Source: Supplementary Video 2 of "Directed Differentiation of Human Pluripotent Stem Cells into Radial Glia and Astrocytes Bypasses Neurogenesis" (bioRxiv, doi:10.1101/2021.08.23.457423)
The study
The authors develop a chemically defined, serum-free method to make astrocytes from human pluripotent stem cells, and compare the cells with commercially available astrocytes in several functional tests.

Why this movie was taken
It is the control recording for a companion movie of the authors' own day-50 iPSC-derived astrocytes. The cells here are commercial human iPSC-derived astrocytes (iCell astrocytes, R1092, FUJIFILM CDI) in culture, loaded with a calcium dye (FLIPR Calcium 6 kit; green, brighter when calcium rises). No added stimulus is mentioned for this movie. It is a single field in one colour, with images taken every 0.6 s; if each of the 249 frames is one image, it covers about 2.5 min. There is no printed clock or scale bar, and the pixel size is not given. The identification rests on the file's caption number; nothing in the frames labels the cells.

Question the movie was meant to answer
Does the calcium signal in these control astrocytes change over time without stimulation, and if so, in which cells, how fast and in what spatial pattern?

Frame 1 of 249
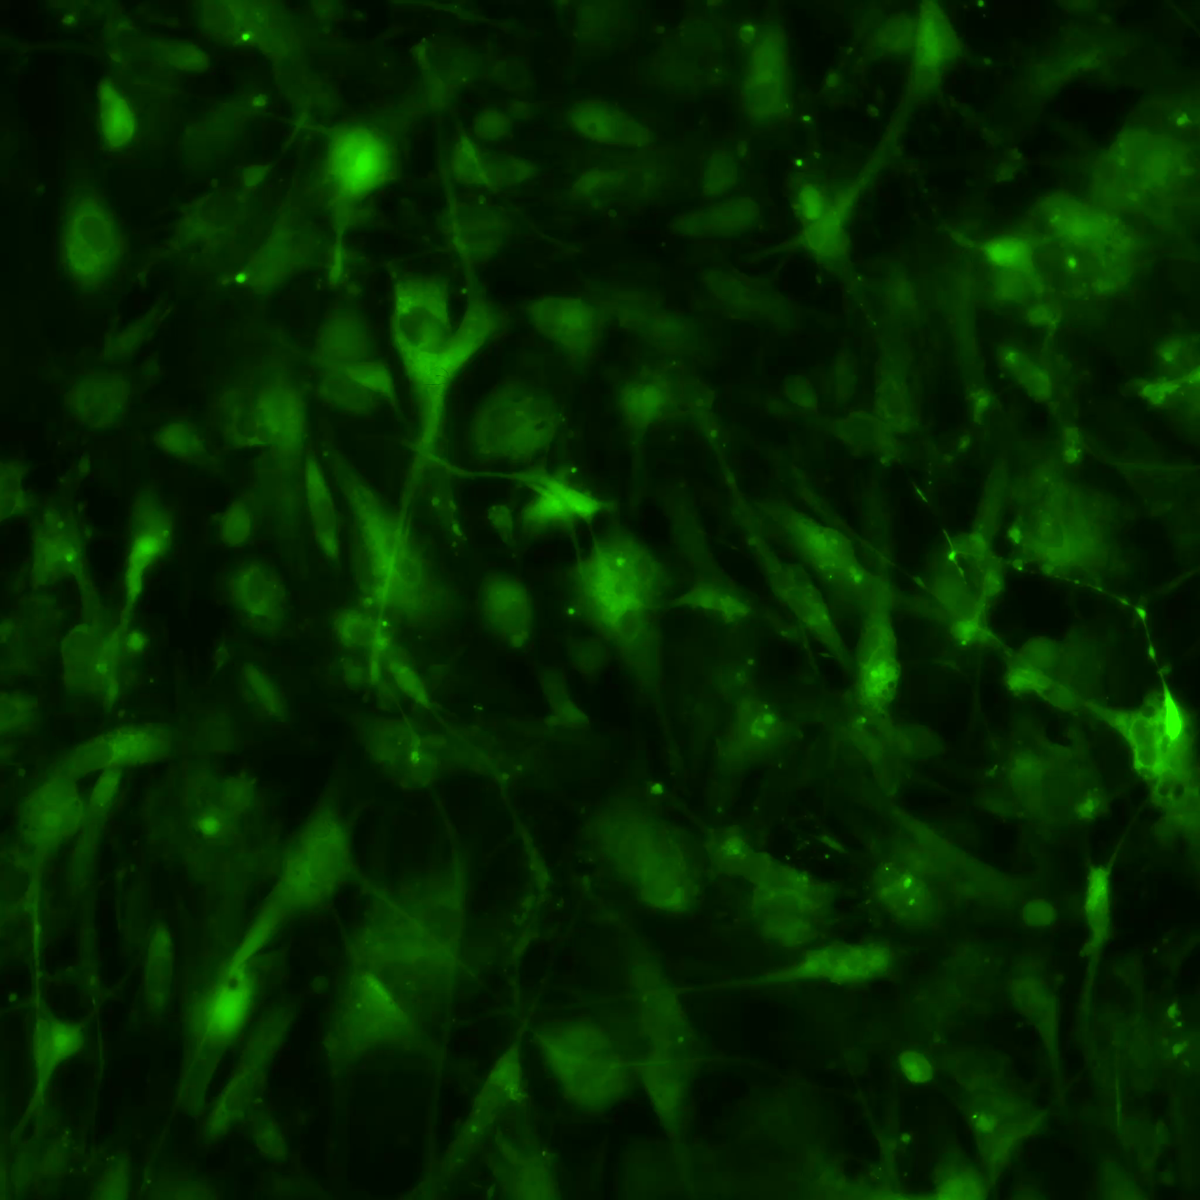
These human iPSC-derived astrocytes form a crowded, overlapping culture in which broad, flat cells lie among spindle-shaped and branched ones, and long thin processes cross their neighbours. Each cell has taken up a calcium dye that, in kits of this type, enters as an ester and is trapped once esterases cleave it, so the signal fills cell bodies and processes.

In astrocytes generally, resting cytosolic calcium is held near 100 nM by pumps in the ER and plasma membrane. Spontaneous rises usually come from IP3 receptors releasing ER calcium, helped by entry across the plasma membrane, and last seconds to tens of seconds. They may stay within a process, fill one cell, or spread through gap junctions and released ATP. The recording asks which of these occurs here without added stimulus.

At this moment most cells show a dim to moderate signal, while a few scattered somata and a cell giving off a thin, beaded process are much brighter. Those could be cells caught with raised calcium, but because the dye is single-wavelength, greater thickness, heavier loading or poor health would look the same. The bright puncta are probably dye in organelles or cell fragments. Only change over time can separate activity from these static differences.

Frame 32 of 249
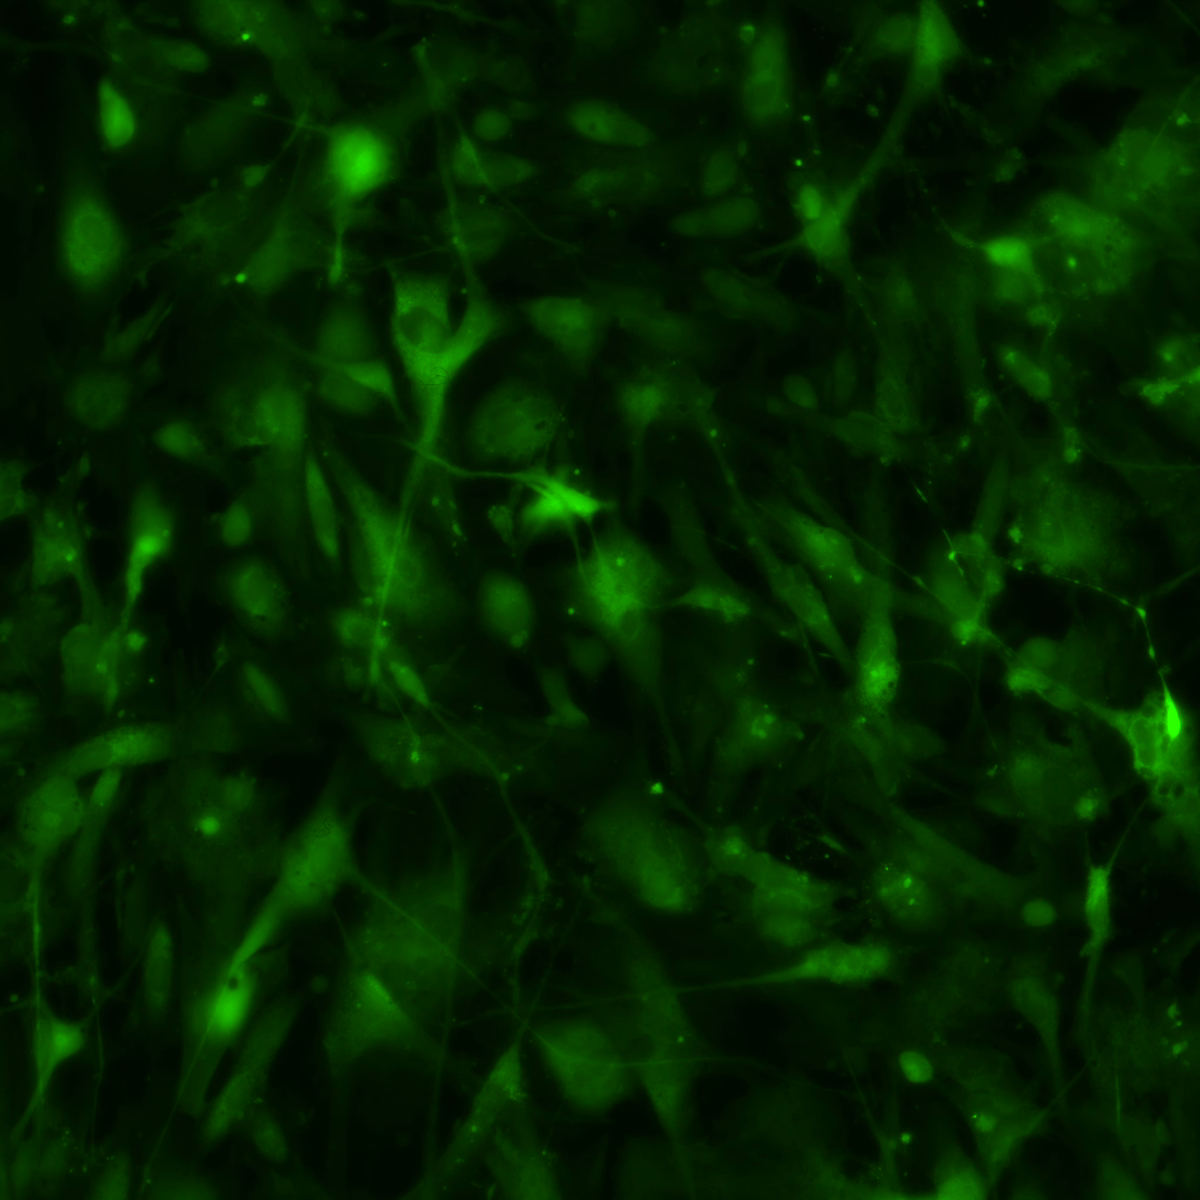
Over these roughly 19 s, the astrocytes show no full calcium transient. No cell brightens and recovers, and no rise passes from one cell to its neighbours, so release and entry of calcium appear to be balanced by its removal in almost every cell. The whole culture dims together by about a tenth, which fits early bleaching or settling of the dye better than a shared fall in calcium.

The brightest somata lose signal along with their quiet neighbours, and the cell with the beaded process loses slightly more. This weakens the idea that they were caught in a brief calcium rise and makes heavier dye loading, thickness or poor health more likely, although sustained high calcium remains possible.

One rounded cell goes against the trend: its nucleus fills in until its outline is faint, and the soma ends slightly brighter while the culture dims. This is probably the foot of a slow calcium rise that reaches the nucleus, although a small focus shift could blur the outline. Small signals confined to thin processes could still be missed, and slower or infrequent activity needs a longer look.

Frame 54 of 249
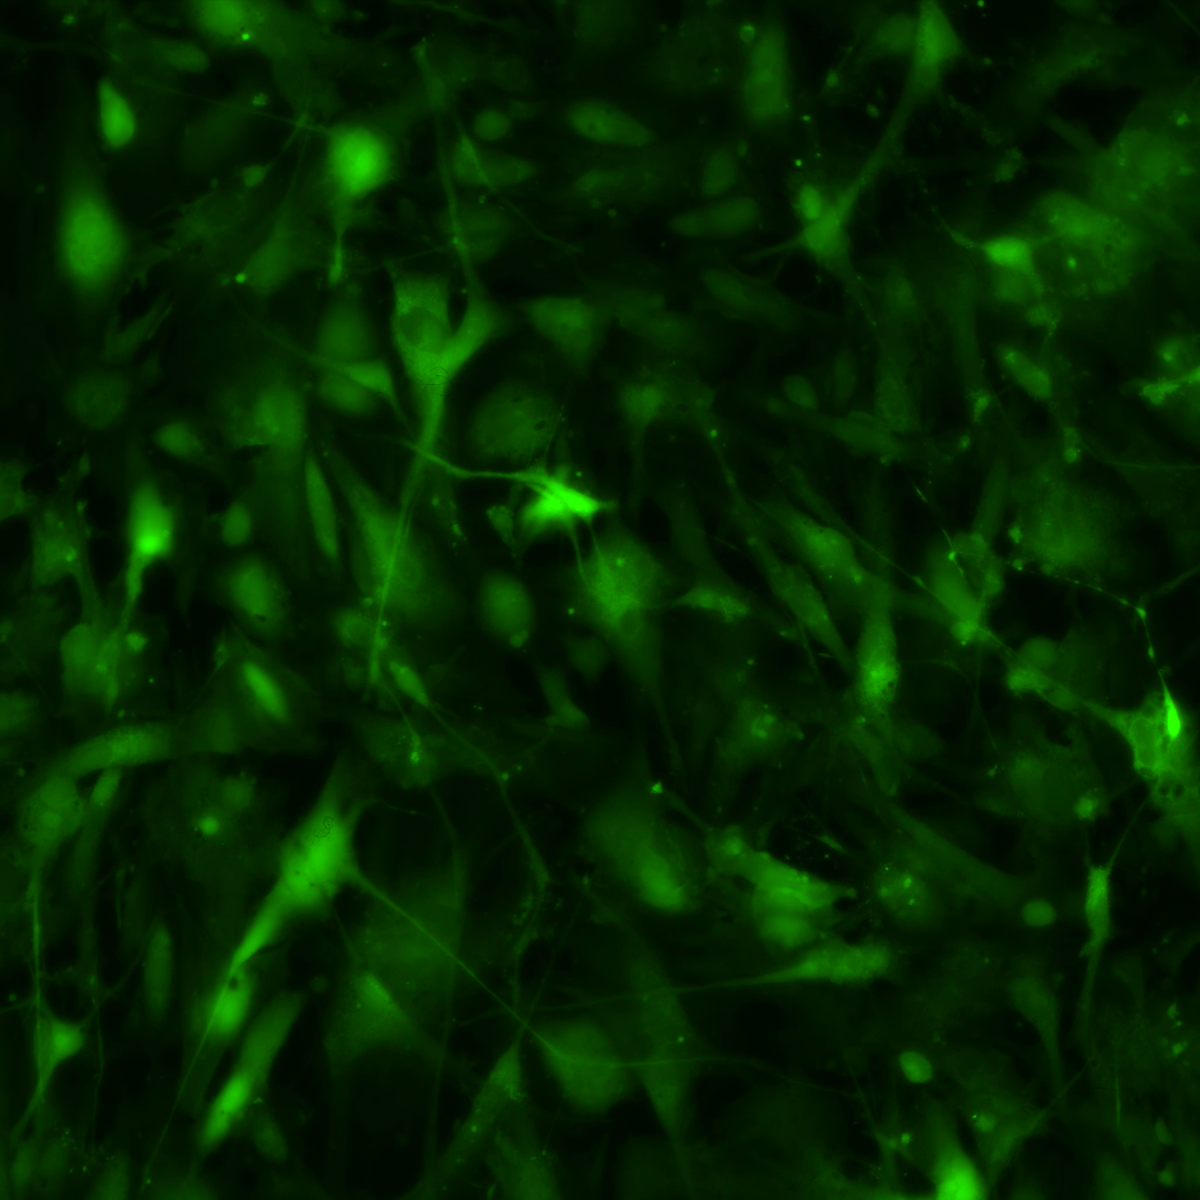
Several scattered astrocytes now raise their calcium without added stimulus, so the earlier quiet was a gap between events. Over about 13 s, a large branched cell brightens gradually, then more steeply in the last few seconds, through its soma and long processes. A small cell with an oval centre joins late, while a nearby spindle cell, a tailed cell and the rounded cell also brighten. So do cells far from this group: the compact spiky cell near the middle climbs toward the top of the display range, a broad cell with two oval centres begins its rise, and cells at the culture's upper and lower edges nearly double. Many of their neighbours hold steady, which argues against a lamp or focus change.

The rises involve whole cells and build over seconds, which fits IP3 receptors releasing ER calcium, with each release promoting more, although entry from outside is possible. The rounded cell's nuclear outline disappears as it brightens, supporting calcium reaching the nucleus.

The active cells are separated by quiet ones and no travelling front is visible. Independent firing is the simplest reading, though a diffusing signal such as ATP could recruit only sensitive cells. No clear recovery is visible yet.

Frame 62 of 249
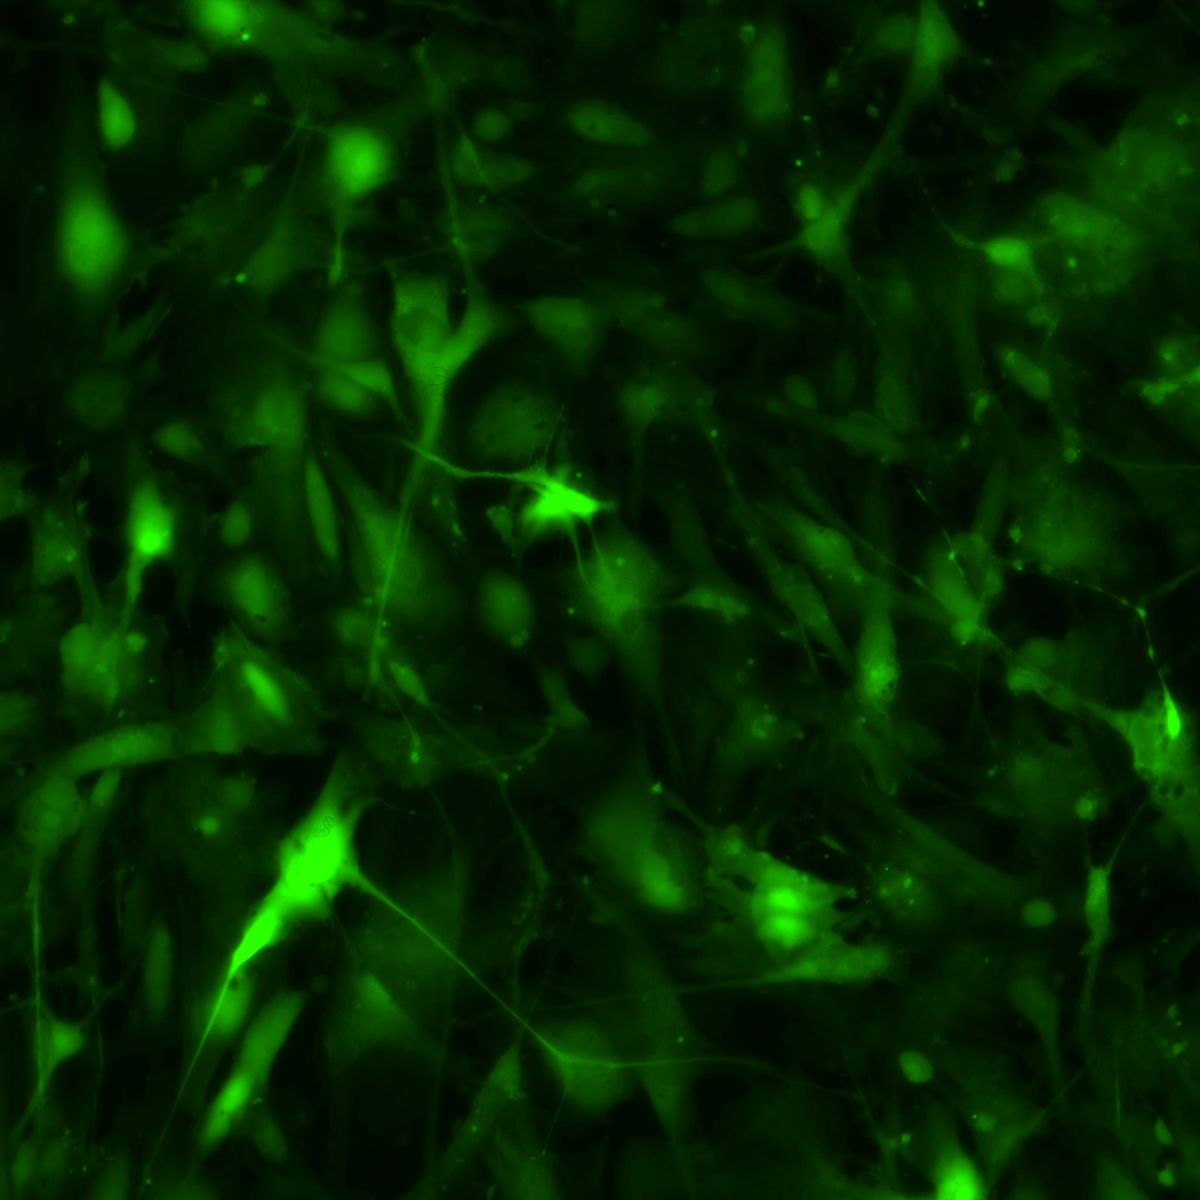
The large branched astrocyte has moved from a gradual rise into a regenerative calcium release. Over about 5 s its soma and thick process climb steeply for the first 2 to 3 s, then stay near the top of the display range, so the true peak is hidden. Its long thin process brightens too, and the far end, where it crosses a flat cell, reaches half its rise about 2 s after the soma. That lag fits release spreading outward, but stretches in between rise almost with the soma, so an orderly wave along the process is not resolved.

The separate, broad cell that was already rising now brightens strongly, most of all in two oval areas that may be nuclei or thick perinuclear cytoplasm. The flat cell body around the earlier oval centre also fills in, and the compact spiky cell stays at the top of the display range.

Quiet cells still lie between the active ones, so staggered, independent firing remains simplest, with diffusing ATP possible. The strongest responders show no clear recovery yet.

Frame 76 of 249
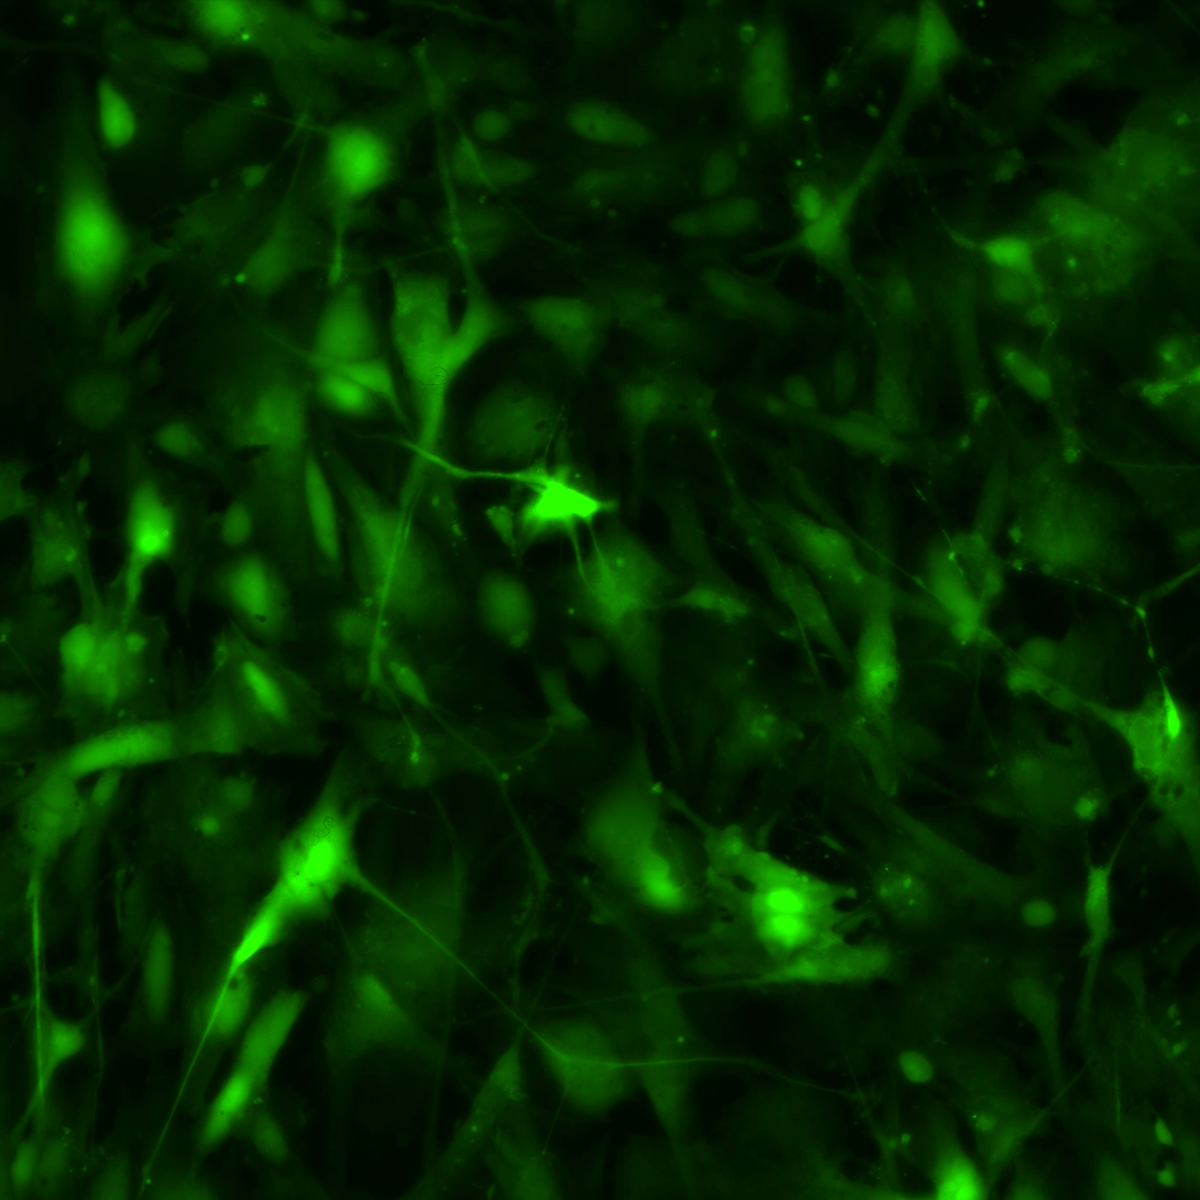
The large branched astrocyte has begun to recover, the first clear decline of a strong responder in this recording. Over about 8 s its soma falls out of the top of the display range and dims, while much of its thick process stays bright. Release has probably slowed as IP3 receptors close, letting ER and plasma-membrane pumps clear calcium. An oval, probably the nucleus, now stands out in the soma; slower clearance from the nucleus could explain this, as could greater thickness there.

Meanwhile, other cells start their own rises. A smooth oval cell beside the Y-shaped cell brightens strongly. A long curved cell brightens gradually, along with a fine process that appears to continue from it, and a rounded cell nearby rises over the same seconds. The Y-shaped cell's soma fills in and its nuclear outline weakens. The compact spiky cell and the broad cell with two oval centres stay strongly raised.

Activity is therefore asynchronous. Close neighbours could share a local signal through gap junctions or ATP, but no front links the scattered responders.

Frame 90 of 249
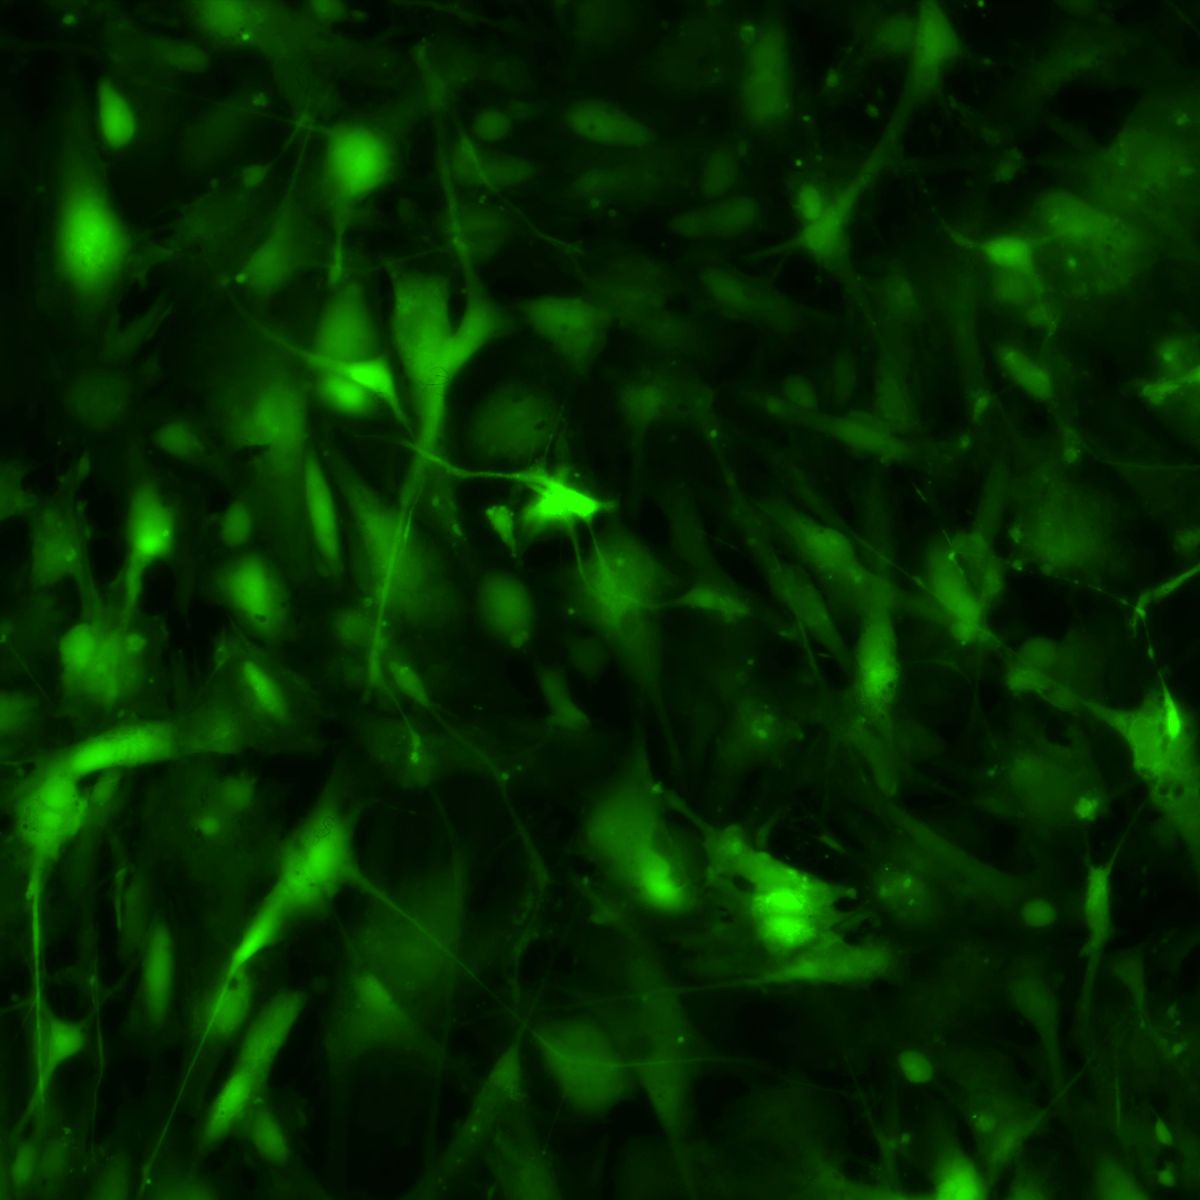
The astrocytes are now at different stages of their calcium cycles, some clearing while others begin releasing. Over about 8 s, the large branched cell keeps dimming through its soma, thick process and long thin process, so removal now exceeds release. Its fall is slower than its steep rise, as expected when pumps must clear calcium that opened channels let in quickly. The tailed cell also fades slightly.

The long curved cell continues its gradual rise, and a rounded body at its bend now climbs steeply. The fine process below had already risen and stays level, so body and process keep different timing. The curved cell, the body at its bend and the process may therefore belong to two or more overlapping cells. A small triangular cell beside the Y-shaped cell brightens with its thin processes, and a little cell beside the compact spiky cell rises earlier.

Near the beaded process, a branch brightens while the bright cell body below changes little. This could be a process-confined signal, or part of another cell crossing there. The broad cell with two oval centres remains high, suggesting prolonged release or slow clearance. Still, no travelling front links these events.

